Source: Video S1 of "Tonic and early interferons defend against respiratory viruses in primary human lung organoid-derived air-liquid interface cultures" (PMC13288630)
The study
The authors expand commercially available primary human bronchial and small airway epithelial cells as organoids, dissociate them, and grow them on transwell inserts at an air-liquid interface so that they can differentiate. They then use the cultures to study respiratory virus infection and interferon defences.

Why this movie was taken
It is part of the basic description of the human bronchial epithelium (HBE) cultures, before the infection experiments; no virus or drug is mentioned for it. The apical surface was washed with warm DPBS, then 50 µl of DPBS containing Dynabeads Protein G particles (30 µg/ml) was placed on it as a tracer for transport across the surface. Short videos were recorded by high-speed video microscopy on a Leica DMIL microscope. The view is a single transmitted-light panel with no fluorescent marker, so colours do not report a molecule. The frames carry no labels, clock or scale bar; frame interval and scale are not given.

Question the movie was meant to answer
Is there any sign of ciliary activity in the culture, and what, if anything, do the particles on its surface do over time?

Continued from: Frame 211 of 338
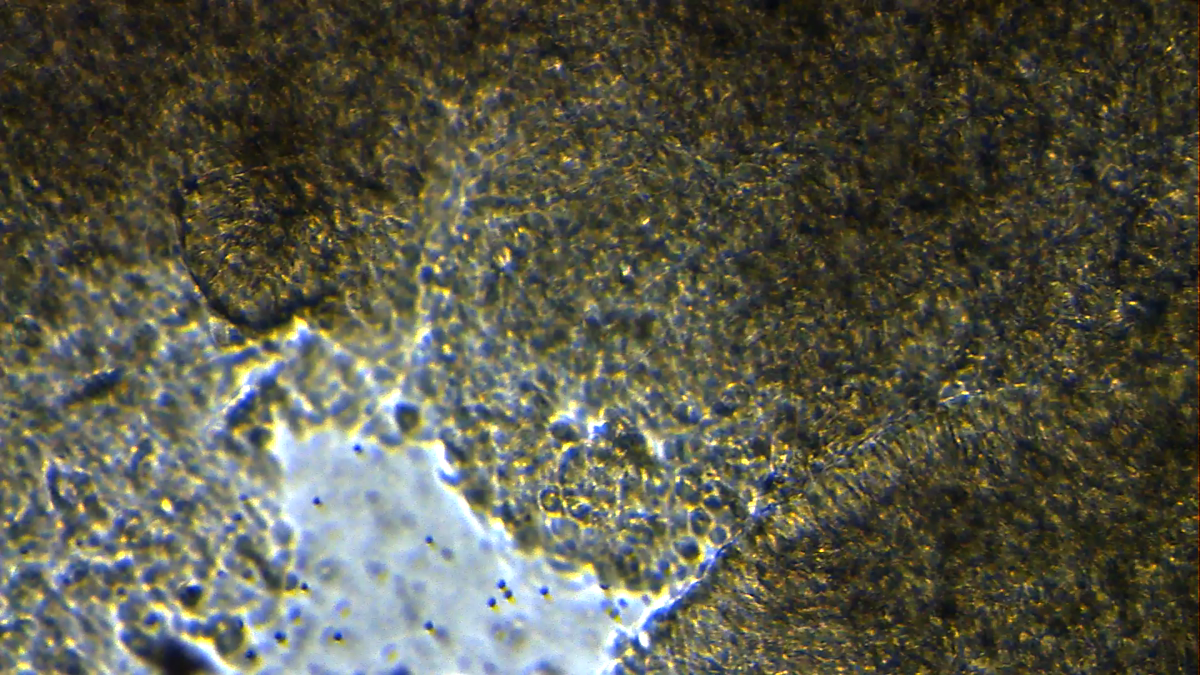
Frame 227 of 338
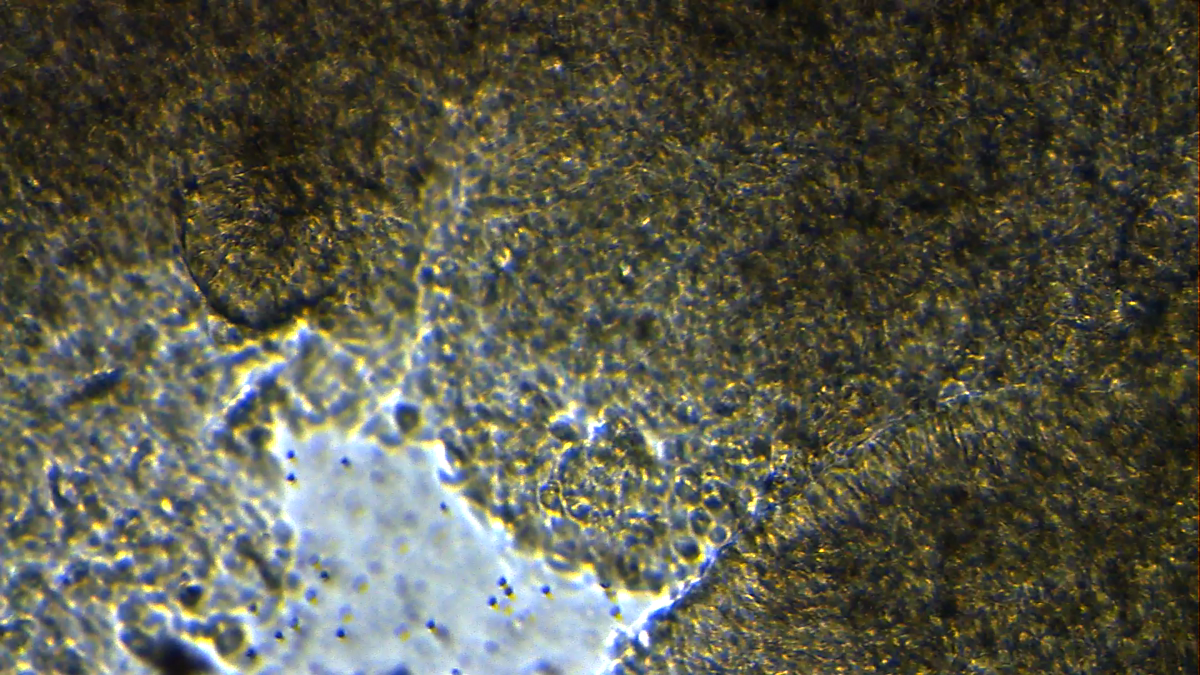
The epithelium keeps supplying and clearing beads together, so the current is being renewed. Two beads travel in tandem over the tissue opposite the exit margin and enter the patch near the narrow end, holding their spacing and moving about a third faster than the sharp bead ahead of them in the open. Meanwhile the bead that was already at that end slips over the cells, speeds up by nearly half and becomes hard to follow. Equal steps by two neighbours suggest that many ciliary strokes are averaged into one coherent layer of flow.

Acceleration near tissue depends on where a bead approaches. The slow bead heading for the side margin gains more than half its pace and turns more directly toward the mound, while the one bound for the narrow end gains only slightly. Uneven pulling by ciliated patches could explain this, as could a change in height. The cluster, and several beads low in the patch, hardly move, consistent with drag or weak adhesion at the membrane.

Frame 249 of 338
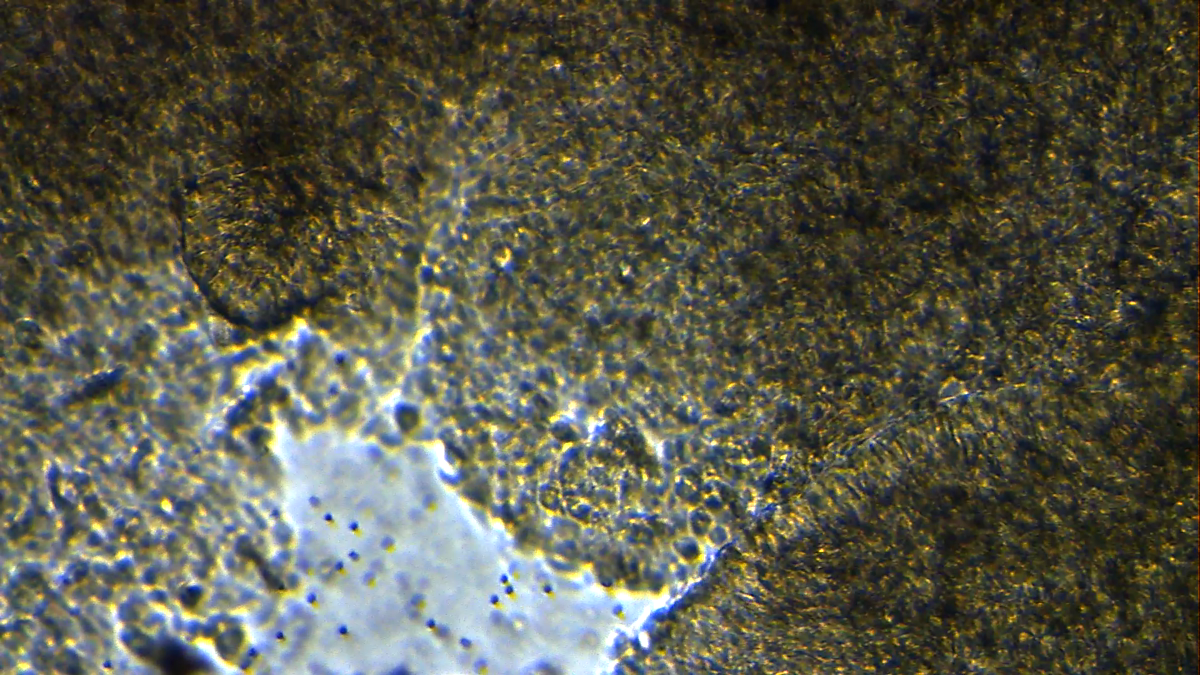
The epithelium keeps moving fluid across its own surface, taking beads off the patch while others arrive. The tandem pair crosses the narrow end and continues over the cells, both gaining speed by roughly a fifth to two-fifths; the leader reaches the tissue below the mound. Two other beads, one at the narrow end and one at the side margin, also quicken as they reach the cells and are lost. The receiving epithelium therefore carries beads onward rather than trapping them at its edge, as expected where pulsing cilia drive the flow.

From the opposite tissue, two more beads enter and form a loose group with one already in the open. All three advance steadily at similar speeds, roughly 60% of the tandem pair's pace near the exit. A sharp bead beside them is slower still, so local layering persists along with faster flow downstream.

The central cluster barely moves. Flow continues without pause or reversal.

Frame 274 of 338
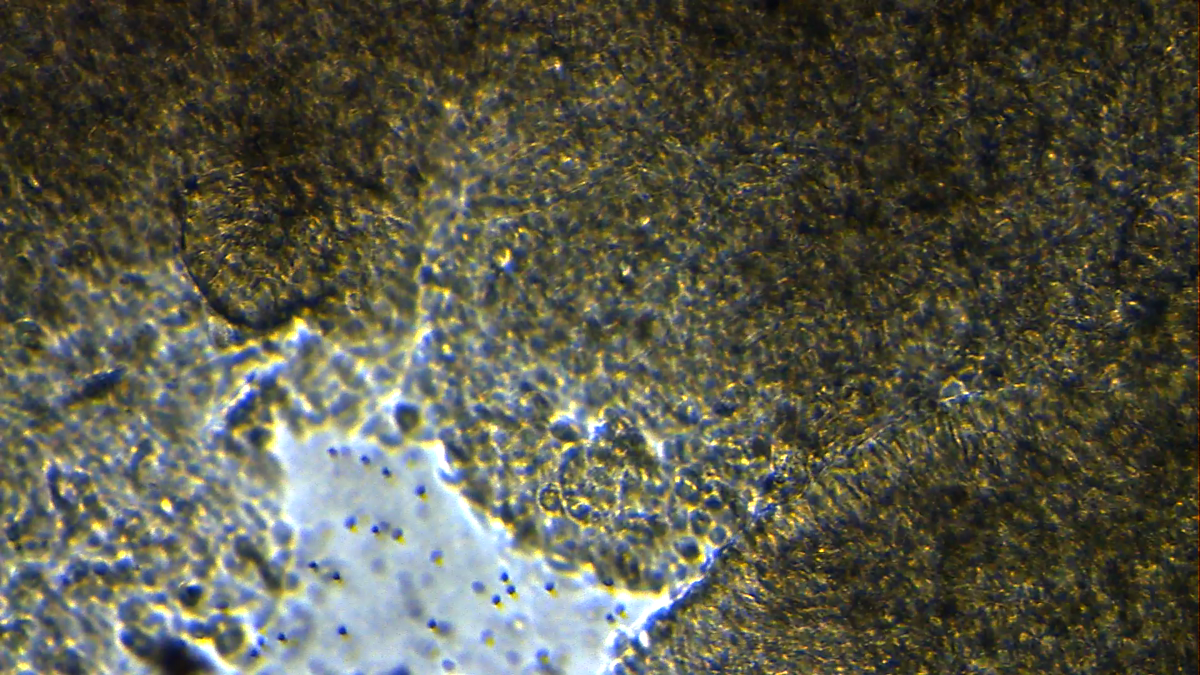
The epithelium is still supporting a structured stream, with faster and slower lanes side by side. A sharp bead leaves the cells opposite the exit margin, at first heading across the patch, then turns strongly toward the narrow end while keeping a nearly constant pace in the open. It closes on the blurred bead ahead, and both end just behind a loose row of beads near the exit. The change of course without a change of speed suggests a bead following curved streamlines, probably set by the beating cells around the patch and by its edges.

The sharp bead is the fastest, while the row covers about three-quarters as much distance and differs little from side to side. A second group farther back covers roughly two-thirds to nine-tenths as much as the row. Within it, a faster bead draws almost level with the sharp slow one noted before, so layering by height probably adds to the sideways differences.

The central cluster creeps only slightly. Inflow is sustained, and the margins keep pulsing at their own rates.

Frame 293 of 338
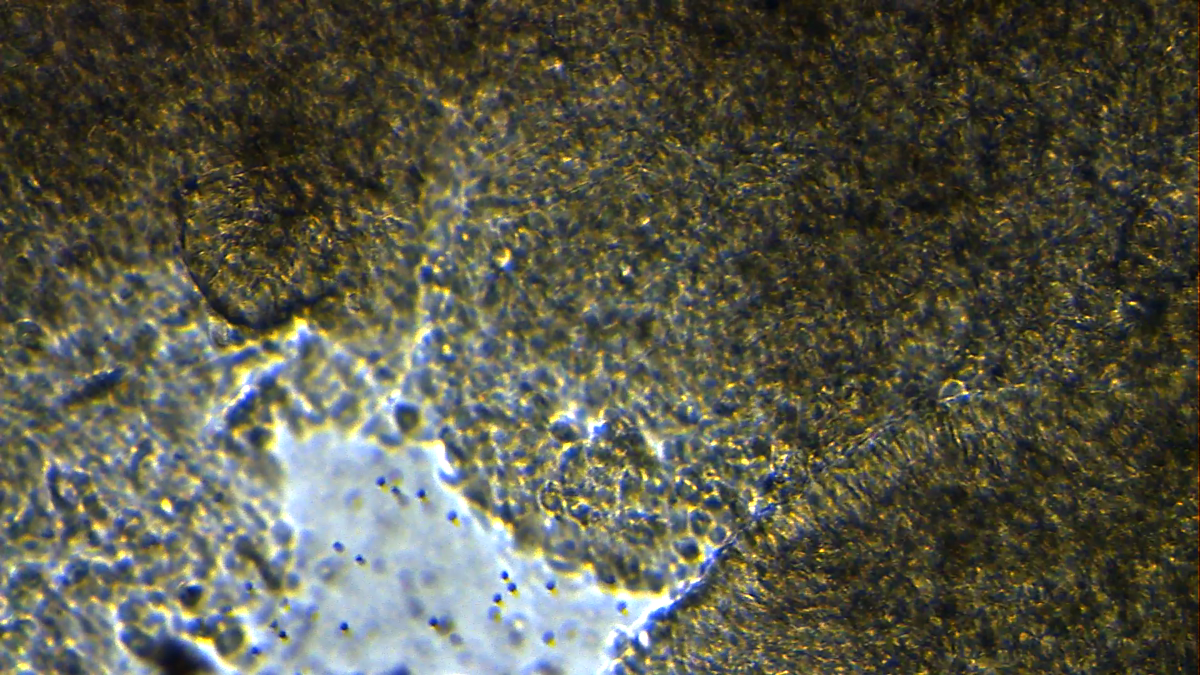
The epithelium clears the whole row of beads from the narrow end, and the current brings the next group up to take its place. Beads nearest the inflow side merge with the cells first. One from mid-row can be followed past the rounded body a little way onto the cells, and another gains about 60% in speed as it passes from the open patch over the tissue. The slowest, nearest the side margin, is lost there at the end. The staggered exit partly reflects who started nearest the edge, and partly faster flow on the inflow side.

The second group advances almost abreast with only a slight gain in pace. Behind it, a pair nearer the opposite tissue keeps its spacing but covers only about 60 to 70% as much distance. The slow cluster barely moves.

The repeated replacement again fits many cilia maintaining an averaged current that runs faster over the cells than over the bare patch.

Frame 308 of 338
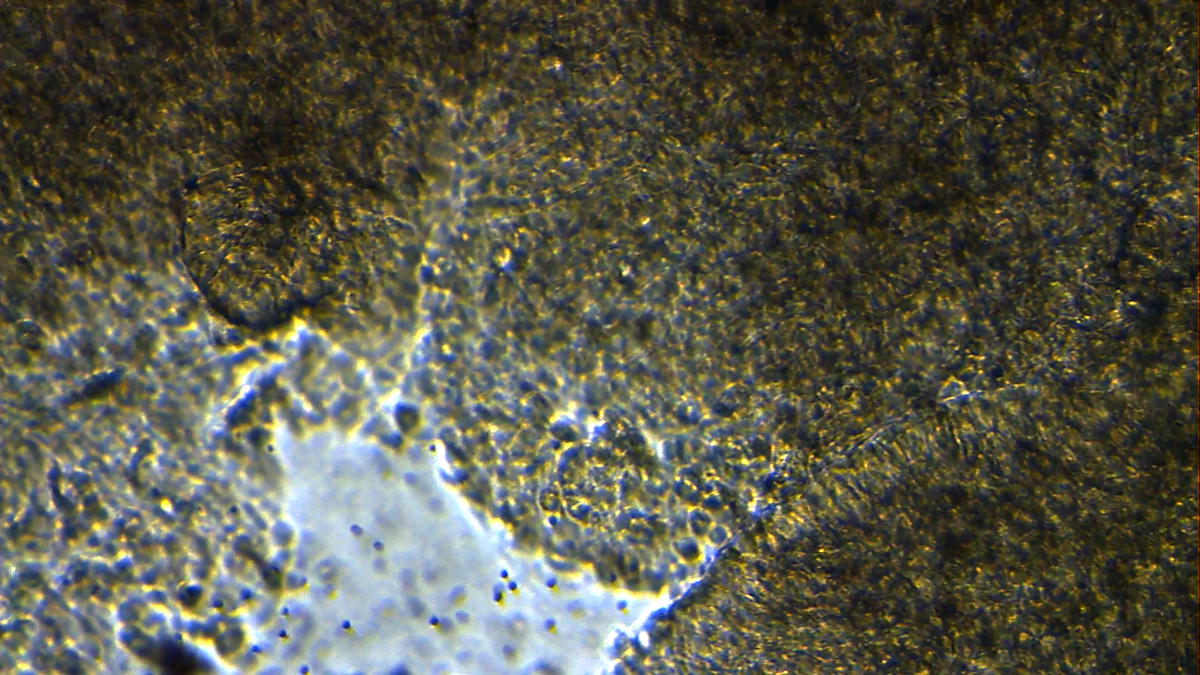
The current takes the leading group off the open patch, and the epithelium opposite keeps feeding beads into the flow. The two beads nearest the rounded body reach it and merge with the cells there. Their mid-group neighbour arrives at the margin beside it, and the slowest, nearest the side margin, becomes hard to follow against the cells. They gain only about a fifth in speed up to the edge. A bead ahead of them, already past the rounded body, quickens by nearly half again as it travels on over the cells, so the strongest drive seems to lie above the tissue rather than at the edge itself.

The pair behind keeps its spacing and drifts the same way at about half the group's speed. Meanwhile, a bead crosses the tissue on the opposite side and reaches the narrow end roughly three times faster than the pair. This fast lane over cells has now recurred, as expected where beating cilia drive the fluid directly, though bead height could still contribute.

The central cluster barely moves.

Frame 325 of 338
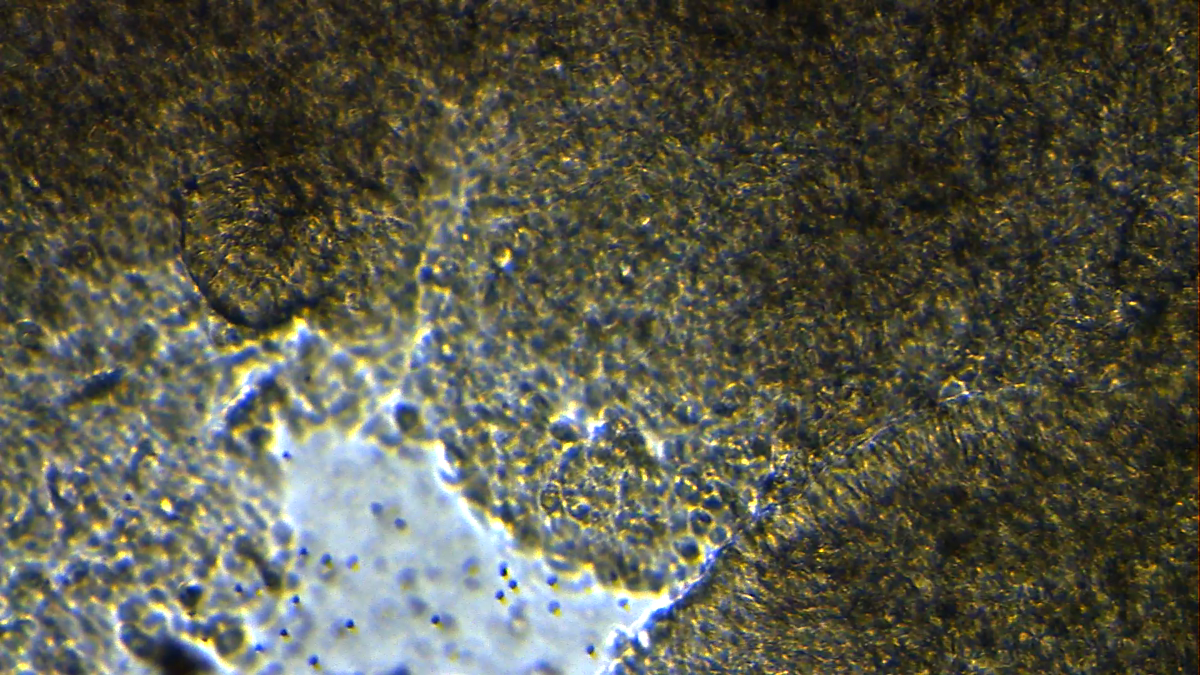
The epithelium beside the narrow end is still feeding a fast lane, and its beads now travel over cells both before and after passing the corner of the patch. The bead that was at that corner moves on over the tissue toward the mound and speeds up. A second follows almost the same track across the opposite epithelium and takes its place there, so the bead now at the corner is a new arrival rather than one that stalled. It keeps a fairly even pace, a little over twice that of the pair in the open. The pair holds its spacing and drifts toward the rounded body.

A repeated fast route over cells is what multiciliated cells with a shared beat direction would produce, with fluid above the bare patch dragged along more slowly. Bead height could still add to the difference.

Behind the pair, three beads advance abreast from the opposite tissue at close to the pair's speed, so inflow is maintained. The central cluster and several low beads scarcely advance, while the margins keep pulsing.

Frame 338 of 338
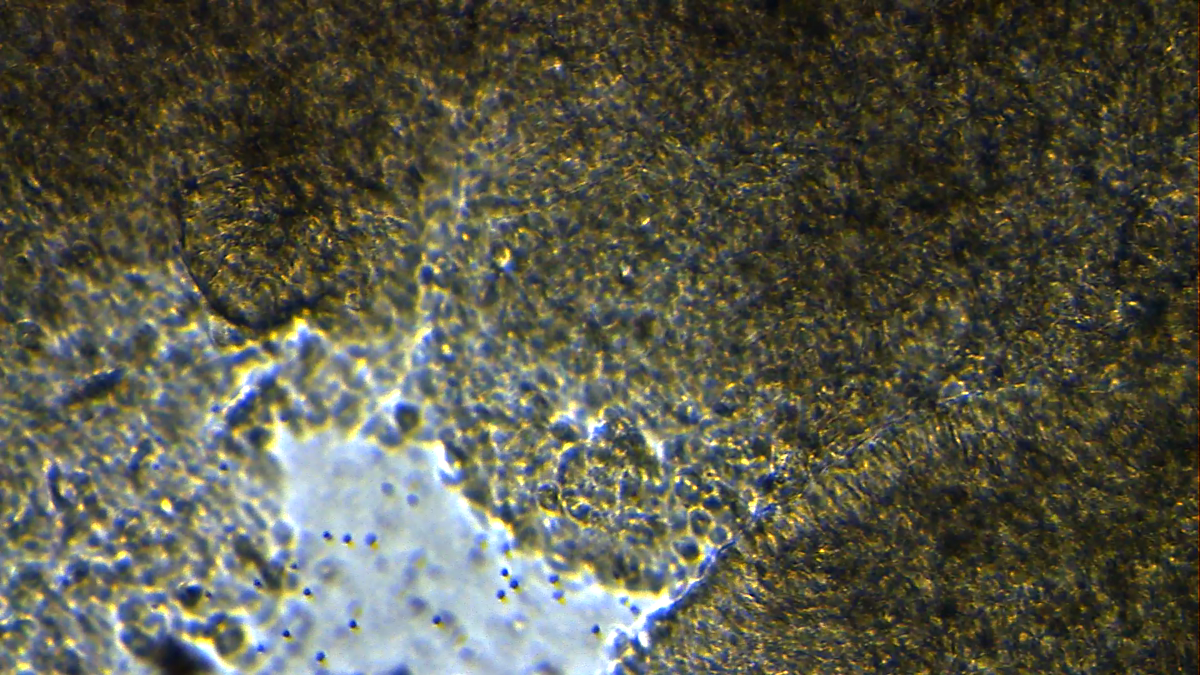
The epithelium keeps its current running to the end of the movie, and the fast lane again runs over the cells. The bead at the corner of the patch slips onto the tissue. The one ahead of it, already over cells, moves toward the mound and is lost just below it, travelling about half again as fast as the corner bead and more than three times as fast as the pair in the open. That gain fits cilia driving fluid where they are present, although height could contribute. The pair and the three beads abreast advance smoothly toward the narrow end at similar speeds, while the central cluster barely moves.

Across the movie, beads are repeatedly carried in and cleared along stable routes, without lasting reversal or obvious slowing. The tissue pulses throughout, each patch at its own rate, and the slowest beads rock in unison at similar rates. Coordinated beating of multiciliated cells is therefore the best explanation for the transport, working in buffer with little original mucus. Single cilia were not resolved, and a small convective contribution isn't strictly excluded.

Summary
Multiciliated cells in an airway epithelium bend their cilia with ATP-driven dynein. When neighbouring cells share a beat direction, their strokes add up to a surface current. Both are visible here: the tissue pulses rhythmically, and beads in the buffer report the current, best over a thin or bare patch surrounded by thick epithelium. The movie has no clock, so times are frame numbers.

From the first interval to the last, fixed spots on the cells brighten and darken about once every three to five frames, patch by patch at different rates. By frame 23 beads were gliding together across the patch, and by frame 64 some were speeding up over the cells beyond it. Trains of beads crossed in frames 82–126, and later beads repeated nearly the same route (frame 211). A row cleared from the narrow end was replaced by the next group (frames 274–293). In frames 308–338, beads passing over cells beside the narrow end moved about two to three times faster than beads in the open. A central cluster crept at a few percent to a tenth of the stream's speed. The epithelium kept its shape, and the net flow never reversed or obviously slowed.

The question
The movie answers the question largely with yes. Bead behaviour is clear: many beads travel in a shared direction, enter from over the epithelium, cross the patch and leave over cells at the narrow end and side margin. Frames 64, 82–126, 211 and 274–338 show this best.

Ciliary activity shows in two further ways. The rhythmic flicker is strong on cells along both margins and lacking over the open patch and much of the thickest, darkest tissue, where poor light could hide it. Its rates differ between places, which lamp flicker, stage shake or compression would not produce. The slowest beads also rock in unison at similar rates while the tissue holds still. Single cilia are not resolved. With only about four frames per cycle and no frame rate, beat frequency in hertz can't be given and could be aliased. Without a control lacking ciliary beating, a contribution from convection or vibration of the liquid isn't strictly excluded.

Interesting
1. Beads run faster over cells than over the bare patch. Most that could be followed across the exit edge sped up, by about a third; fast ones entering from the opposite tissue slowed, typically by about a fifth. Local ciliary driving would explain this, and in nasal samples bead speed was highest nearest the ciliated edge (PMC5510807). I'm moderately confident, because bead height also varies. Tracking beads in three dimensions, then staining acetylated tubulin in the same field, would test it.

2. The central cluster isn't stuck: its persisting beads creep with the current by roughly three to eight bead widths over the movie, rocking as they go. Clearance may span small epithelial defects while leaving a slow layer near the membrane where particles, perhaps including virus, linger. Other washed bronchial cultures had immobile beads where ciliated cells were lacking (PMC5799192). The creep and rocking are clear; the slow layer and its consequences are a guess. Nuclear staining could confirm that the patch is bare, and depth-resolved tracking could separate slow fluid from weak adhesion.

3. Some bead paths curve toward the narrow end, and neighbours sometimes part toward different margins. This could reflect local differences in beat direction, or simply the shape of the ridge, mound and patch. My confidence is low. Mapping basal-foot orientation and beat direction against flow, in folded and flat regions, would distinguish these.

